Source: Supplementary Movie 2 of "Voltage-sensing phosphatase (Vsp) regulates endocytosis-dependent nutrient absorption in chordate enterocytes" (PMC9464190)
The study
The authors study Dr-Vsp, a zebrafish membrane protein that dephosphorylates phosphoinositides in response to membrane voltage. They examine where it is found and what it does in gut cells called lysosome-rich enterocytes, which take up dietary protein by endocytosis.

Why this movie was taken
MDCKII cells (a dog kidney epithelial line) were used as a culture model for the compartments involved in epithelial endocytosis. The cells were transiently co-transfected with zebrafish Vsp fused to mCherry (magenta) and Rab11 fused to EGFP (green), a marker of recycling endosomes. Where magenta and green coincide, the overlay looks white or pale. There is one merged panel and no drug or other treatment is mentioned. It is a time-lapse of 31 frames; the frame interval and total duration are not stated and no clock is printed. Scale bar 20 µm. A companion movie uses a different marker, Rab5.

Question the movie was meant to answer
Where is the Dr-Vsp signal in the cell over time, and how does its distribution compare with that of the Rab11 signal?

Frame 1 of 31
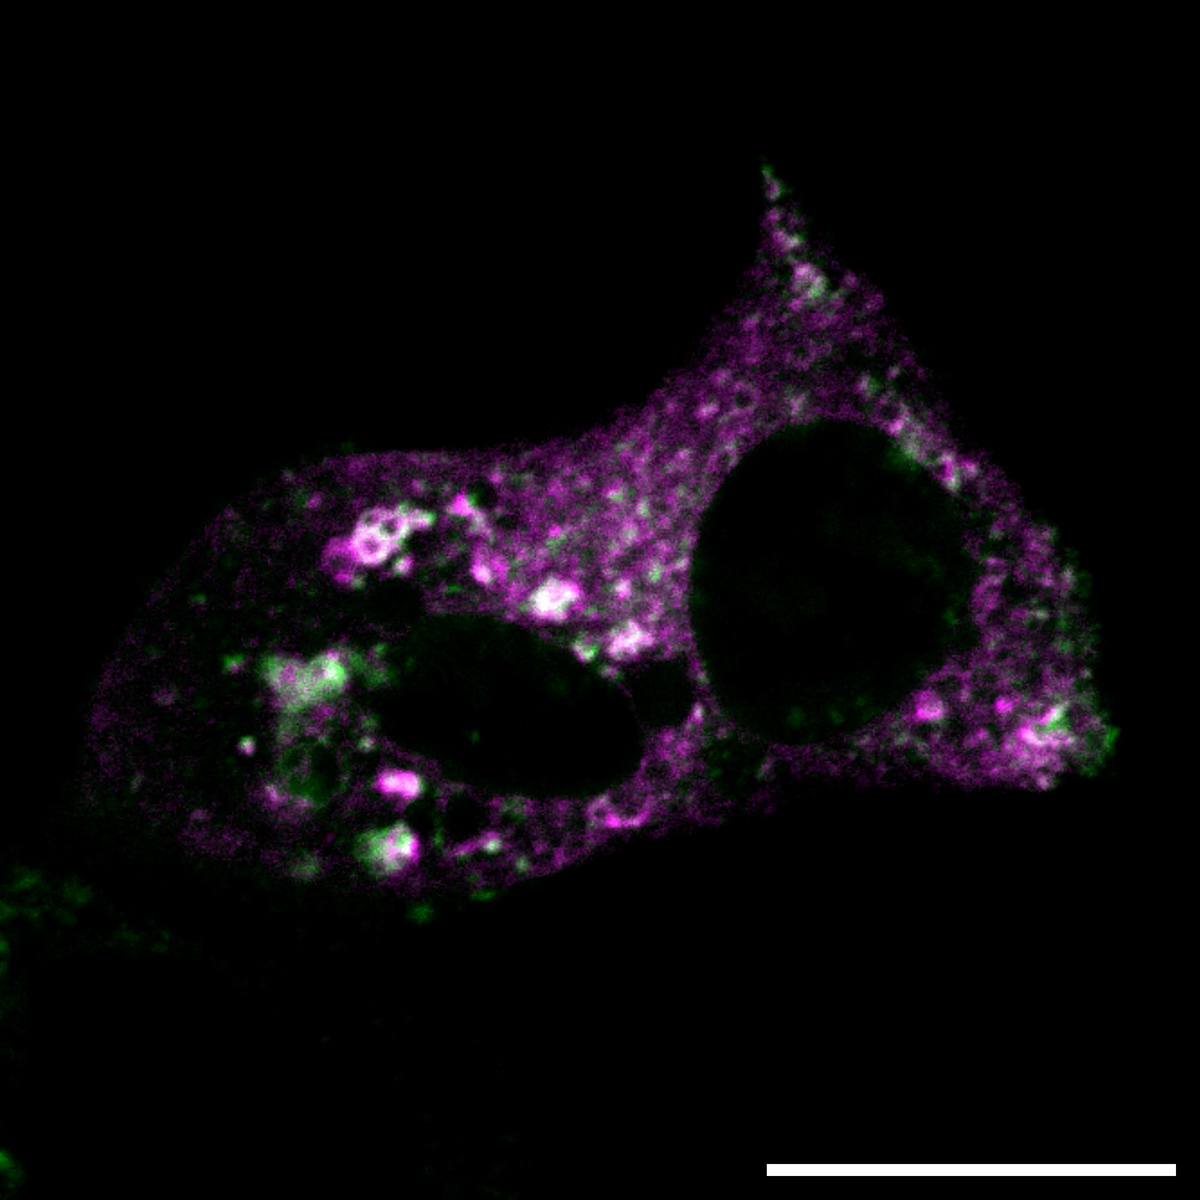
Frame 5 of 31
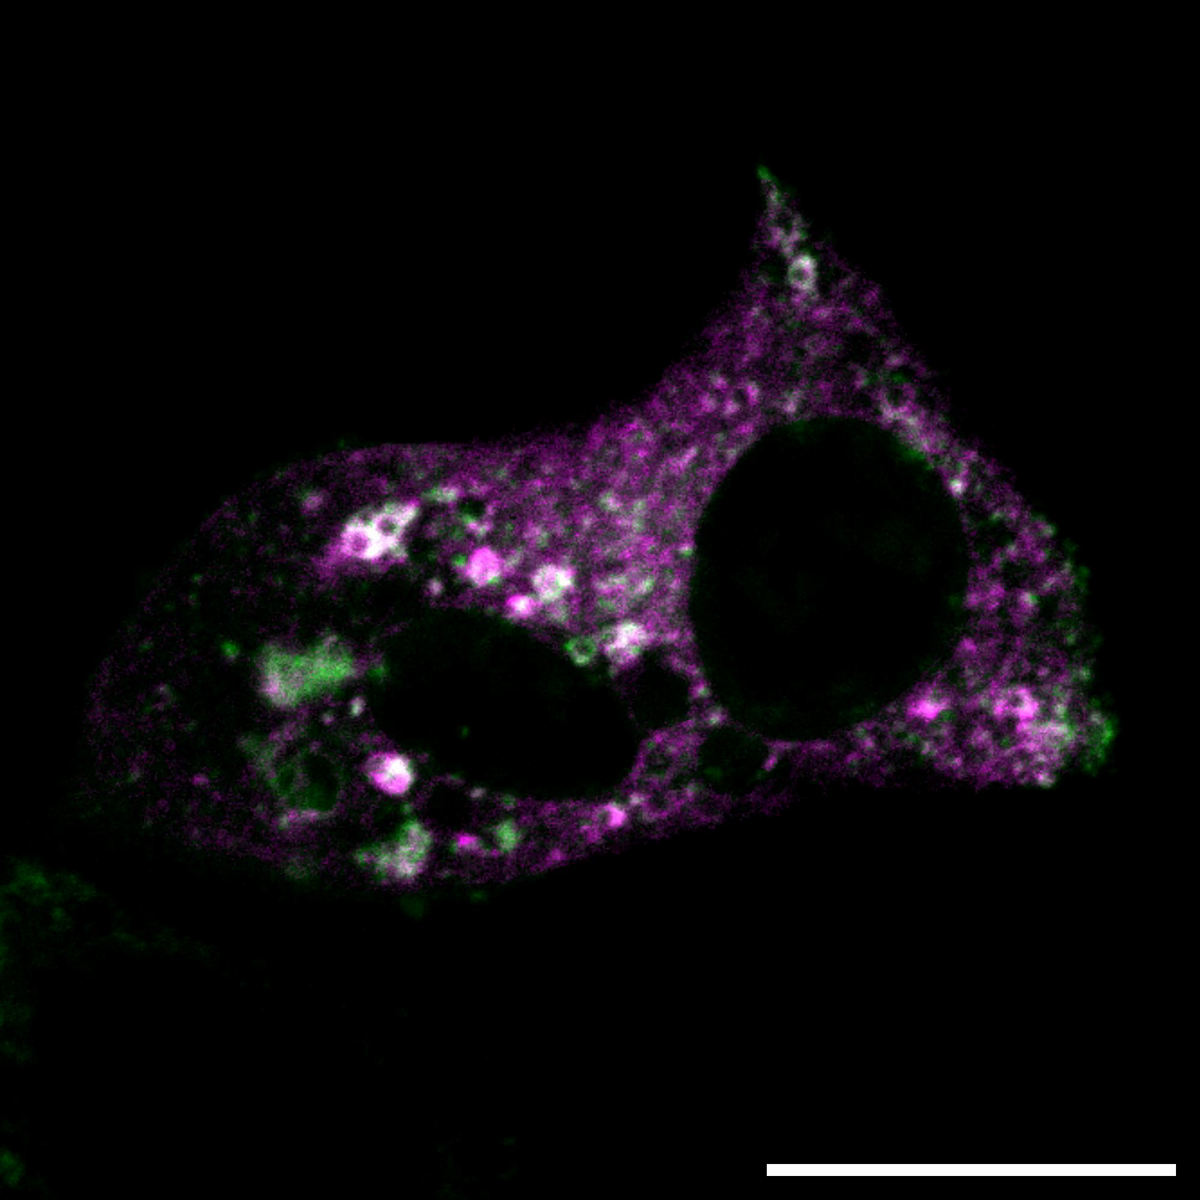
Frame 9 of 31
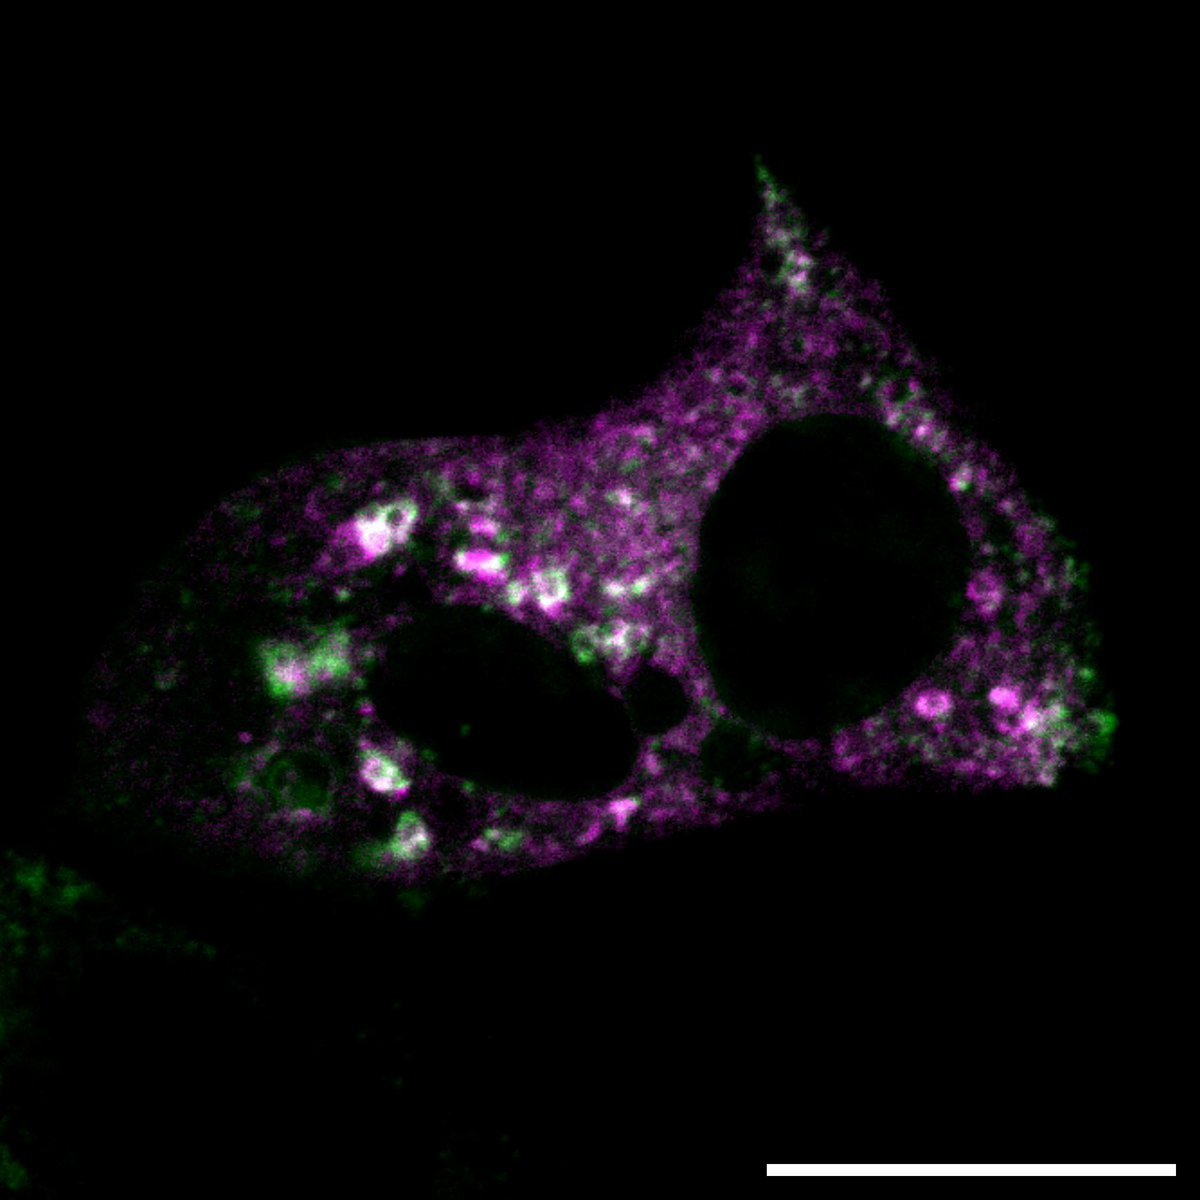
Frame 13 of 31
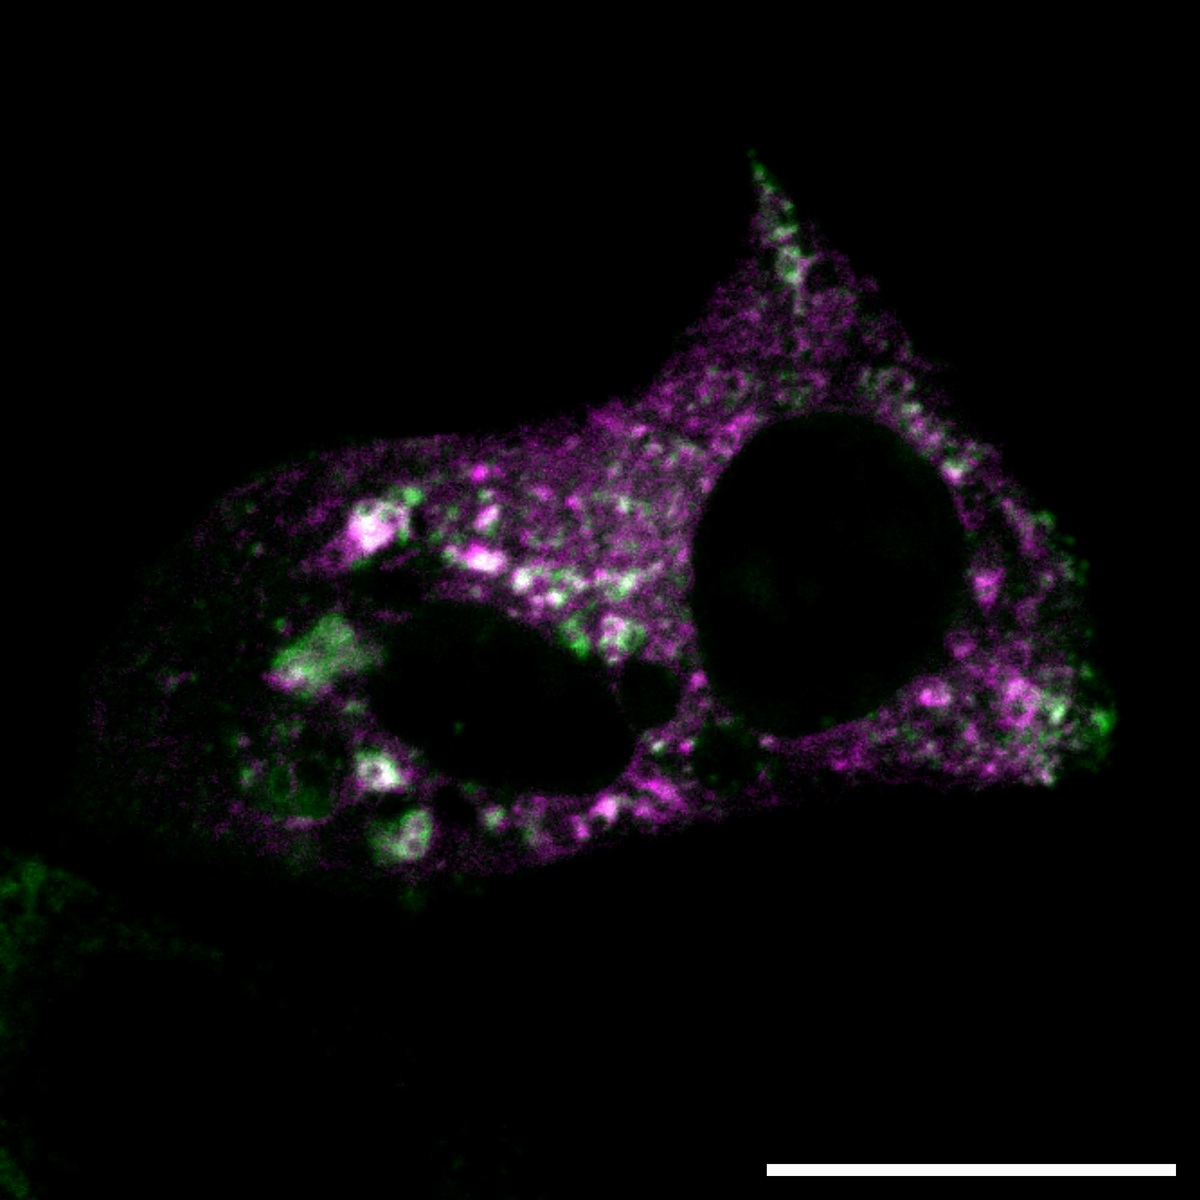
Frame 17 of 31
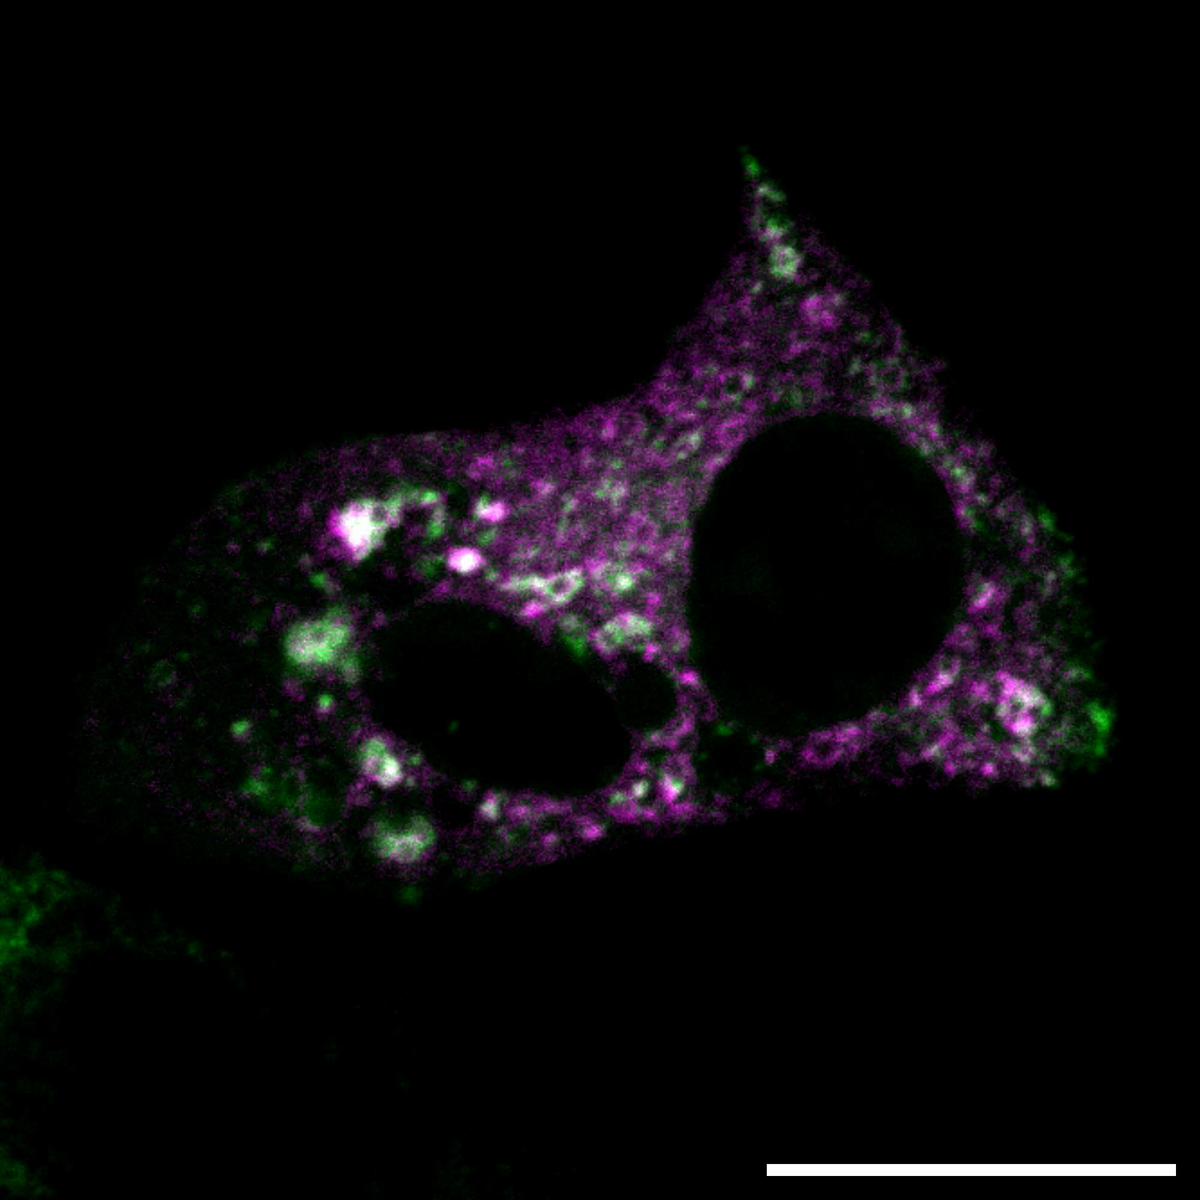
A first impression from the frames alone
One endosome changes from Dr-Vsp-rich and compact, to a double-labelled ring, to a Rab11-rich elongated body. Seen: the body is mainly Dr-Vsp at frame 1, carries both proteins by frames 5-9, is a ring with a lumen around frames 9-18, and is an elongated, clearly Rab11-rich body by frames 23-29. It can be followed in every frame and barely moves. Established: endosomes can change identity by exchanging Rab proteins, under phosphoinositide control. Inference: Dr-Vsp may mark an earlier state and be sorted out as Rab11 membrane takes over, or a Dr-Vsp vesicle may be replaced by a docked Rab11 compartment. An ordered change on one organelle says more than whole-cell overlap. The notes treat its steps separately. The late Dr-Vsp at one end (frames 30-31) follows a Dr-Vsp streak lying alongside, so it does not clearly reverse the sequence.

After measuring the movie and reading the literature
One endosome's Vsp-to-Rab11 balance shifts over time
In one dog kidney cell, one 2-3 µm endosomal body shifts from mostly a zebrafish voltage-sensing phosphatase toward the recycling marker Rab11, but a single focal plane cannot show whether it matured, joined another vesicle, or rolled through focus.

What cannot be settled comes first: this is one body in one cell, in a single focal plane, without a frame interval, inactive-enzyme control or third marker. The observation holds; its cause is untested.

The first reader saw a body beside the oval nucleus pass from Dr-Vsp-rich to double-labelled ring to Rab11-rich elongated body. It is trackable in 31 of 31 frames, and its Dr-Vsp fraction falls from 0.67 to 0.52 by frame 9 and 0.35-0.39 by frames 24-27, then returns to 0.47. The whole cell moves only from 0.62 to 0.56, so bleaching does not explain it. Early saturation hides part of the change.

How the swap happens depends on the measure. Integrated Rab11 rises 2.4-fold by frame 9 while Dr-Vsp also rises. But the visible area grows 1.8-fold in those frames. Per pixel, Rab11 rises only 1.3-fold and Dr-Vsp falls steadily. Area growth with a bar-to-ring outline is what a focal plane entering the body would give. The body just below dims in both channels, blurs and recovers at frames 29-31, so part of the late loss is shared, probably focus. Its fraction stays at 0.40-0.50, so simple defocus does not produce the target's ratio change.

The structure argues against one uniform membrane. The labels lie on different sides from frame 2, a tail appears at frames 9-11, and the body is two-lobed by frames 17-20. Four of 15 tracked bodies in this movie, this one included, shift strongly toward Rab11 and 0 of 15 shift back as far; the Rab5 movie shifts both ways. Of the other three, two show a separate Rab11 spot arriving or lying beside the Dr-Vsp spot and one gains Rab11 within a patch.

I judge docking, fusion or apposition in a patchy cluster most likely (about 48%), rotation or stacking next (about 32%), and maturation with sorting-out of Dr-Vsp third (about 17%).

The source paper reports static overlap, which a reviewer called suggestive. Rab11 docking, subdomains and cargo removal on single endosomes are already documented, as is kiss-and-run cargo flow to Rab11 vesicles. What is left as new is Dr-Vsp as the partner, on one body. Fast z-stacks of many bodies with Rab5, Rab11 and active or inactive Dr-Vsp would decide it.

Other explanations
1. Rotation or focus change of a patchy organelle, or two stacked vesicles, about 32%. For: bar-to-ring change and area growth of 1.8-fold look like the plane entering the equator and account for most of the integrated Rab11 rise; labels segregated; neighbour dims, blurs and recovers; Dr-Vsp partly returns. Against: simple defocus fails, since the neighbour's fraction stays 0.40-0.50 while the target's moves 0.67 to 0.35.

2. True in-place maturation, Rab11 recruited and Dr-Vsp sorted out, about 17%. For: smooth order, continuous track, steady Dr-Vsp density loss, green all over the body at 24-29, Rab11 appearing within a patch in 1 other track. Against: 1 body only; late partial reversal; two lobes; small density gain of Rab11; 2 of 3 other shifters look like separate vesicles.

3. Bleaching, scaling or saturation as main cause, about 3%. Whole-cell red falls 12% and green rises 14%, too little; saturation hides early Dr-Vsp.

4. Picking an extreme from drift contributes: the target ranks third of 15. Bodies starting Dr-Vsp-rich change more (median -0.55 against -0.10), though start against change is not significant (rho -0.32, p 0.24).

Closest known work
Nearest: PMC8635980 (opened). Single enlarged endosomes in HeLa cells followed with Rab5, Rab7 and GFP-Rab11: Rab11 vesicles dock on, probe and circle endosomes throughout maturation, independent of Rab conversion, in separate subdomains; cargo such as TfR arrives and is removed. Same: Rab11 and another membrane protein changing on one endosome, in domains. Differs: nigericin-swollen endosomes, no Vsp. Left as new: only that Dr-Vsp is the partner, on one body.

PMC9359993 (keyword passages): Rab11 vesicles kiss-and-run on sorting endosomes, cargo flows into Rab11 structures. Other proteins.

PMC2808209 (keyword passages): GRASP-1 and Rab11 on large endosomal domains with transient overlap of Rab11 tubules; neurons.

PMC6763463 (keyword passages): receptor transfer from Rab5 to Rab11a compartments in T cells; population measure.

PMC5656325 (abstract only): loss of 5-phosphatase dOCRL reduces Rab11-dependent recycling.

These searches found no paper tracking Vsp against Rab11 on one endosome.

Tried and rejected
- Bleaching or whole-cell drift: too small.
- Mask effects: a green-only mask gives the same ratio curve.
- Defocus alone: the neighbour dims with a much smaller ratio change.
- Spliced or duplicate frames: none, frame differences are even.
- A 2.4-fold Rab11 gain as proof of recruitment: per pixel it is 1.3-fold, so this was weakened.
- A general Rab11-specific drift: slopes lean toward green in both movies (17 of 24 and 12 of 16), so a mild lean also occurs with Rab5.
- Other shifting tracks as clean repeats: 2 of 3 show separate spots.

